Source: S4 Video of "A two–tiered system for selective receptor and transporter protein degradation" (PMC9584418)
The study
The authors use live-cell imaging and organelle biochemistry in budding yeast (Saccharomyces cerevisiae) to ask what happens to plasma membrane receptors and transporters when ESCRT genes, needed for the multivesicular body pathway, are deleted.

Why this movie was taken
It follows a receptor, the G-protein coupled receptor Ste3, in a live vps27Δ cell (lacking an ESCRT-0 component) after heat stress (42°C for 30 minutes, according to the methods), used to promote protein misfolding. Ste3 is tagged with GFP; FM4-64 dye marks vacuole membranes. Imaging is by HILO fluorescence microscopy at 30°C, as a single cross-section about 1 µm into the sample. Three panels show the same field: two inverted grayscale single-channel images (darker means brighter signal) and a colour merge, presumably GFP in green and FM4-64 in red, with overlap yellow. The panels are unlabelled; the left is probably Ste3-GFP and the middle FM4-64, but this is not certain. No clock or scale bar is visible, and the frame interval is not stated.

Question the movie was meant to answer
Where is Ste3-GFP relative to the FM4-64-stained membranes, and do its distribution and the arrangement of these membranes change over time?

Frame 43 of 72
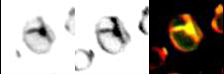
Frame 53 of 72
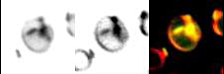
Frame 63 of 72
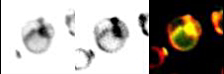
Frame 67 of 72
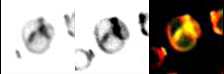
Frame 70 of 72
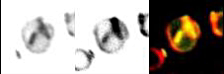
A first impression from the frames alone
The Ste3-bearing vacuole boundary ends as a short bar that looks free at both ends. Seen: at frame 63 the boundary is a long curved band reaching the outer membrane. At frame 67 it is a short, steep bar with a thin junction to the wedge. At frame 70 its outer end is also blunt and pulled inward, and Ste3-GFP and FM4-64 remain together in it. Established: in wild-type yeast, fusion around the rim of docked vacuoles can release the boundary as an intralumenal fragment. Inference: this may be the start of ESCRT-independent internalisation of a GPCR. The final state is one exposure in one section, the outer gap is shallow, and the lumens still differ in diffuse GFP, so a tilted but attached boundary is also possible.

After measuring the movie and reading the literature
Receptor-bearing vacuole wall shortens, but release is unproven
In one yeast cell the receptor-rich wall between two touching vacuoles ends the movie as a short, steep bar, which the paper already labels a newly formed released fragment, although the pixels do not show that the bar has come free.

The tests that would settle this, a z-stack and a longer recording, cannot be run, and the one test for a free end that could be run came out against it. Everything below rests on one cell and one event.

When two yeast vacuoles dock, they share a flat double membrane. Fusion around its rim can cut that membrane free as an intralumenal fragment (established). The first reader saw the Ste3-bearing boundary finish this movie as a short bar, apparently free at both ends, and suggested the start of such a release.

The bar is real. The file has 21 distinct exposures. The last two, frames 67-69 and 70-72, show a compact, steep bar in Ste3-GFP and FM4-64, where frames 63-66 showed a longer band reaching the outline. Its junction with the bright wedge is thin at the end: 107 in GFP against a bar of 188.

Freedom at both ends is not shown. At the outer end the connecting signal is 1.7 times the nearby outline in GFP and 1.03 times in FM4-64. The same kind of test on S2, where a boundary visibly detaches, gives about 0.5 in both channels. Blur could still hide a small gap, and the FM4-64 value resembles S2 one exposure before it opens. The look is not unique to the end either: at frame 53 the boundary is already a short bar, yet it meets the outline again by frames 56-63.

Mixing of the two lumens does not decide the matter. The diffuse GFP ratio rises from 0.51 to 0.70 over the last three exposures, which favours opening, but earlier exposures already spanned that range and the value depends on the region used. In S2 the internal flap contaminates the same measurement.

I put an attached or tilted boundary at about 60%, and fragment formation starting or just completed at about 35%. The cause and any entry of Ste3 into the lumen are untested here.

The idea is not new. Fig 6E prints this cell, ends at this exposure and marks the bar as a 'newly formed ILF'; the text uses S4 to conclude that this pathway can handle Ste3. The same process was shown earlier for the transporter Hxt3, including in vps36Δ cells after heat stress. What remains is a caution: S4 is weaker visual support for internalisation than S1 or S2, whatever the paper's other evidence shows.

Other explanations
1. Rim fusion making an intralumenal fragment (ILF), starting or just completed: about 35%. FOR: Fig 6E arrowhead, rising lumen ratio, thinner inner junction, clear Mup1 cases in S1 and S2, Vam3 needed for Mup1 degradation (Fig 3F). AGAINST: no free outer end, no free movement, film ends after 2 exposures, no Ste3 fusion-mutant control seen in Fig 6. 
2. Microautophagic invagination: under 5%. AGAINST: the bar derives from a pre-existing two-vacuole boundary, and ESCRT-0 is missing.
3. Noise, splice or compression: under 2% for the bar, since two channels and two exposures agree; the small apparent outer gap could be display or blur.

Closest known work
PMC9584418 (opened): same cell, same bar, same interpretation. Left over: the similar bar at 53 that rejoins, and the lack of a measurable free end, are not discussed in the passages read. PMC6299085 (opened, passages): Hxt3-GFP on ILFs during live vacuole fusion in wild-type and vps36Δ cells after heat stress; same process, but a transporter rather than a GPCR. PMC7542719 (search abstract only): ESCRT role in microautophagy, a rival route. Yang et al. 2021, which disputes ILF claims, seen only as discussed in the reply letter.

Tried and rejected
Lumen mixing as a decisive test: dropped, because in S4 the ratio depends on the box and in S2 the internal flap enters the box (the FM4-64 ratio also rises), so the rise from 0.44-0.65 to about 0.9 is partly membrane signal. Straight-ray profiles exaggerate gaps at a curved boundary, so saddles were used. The first lumen measurement read background at a box corner and was discarded. Splicing: only repeated exposures found.

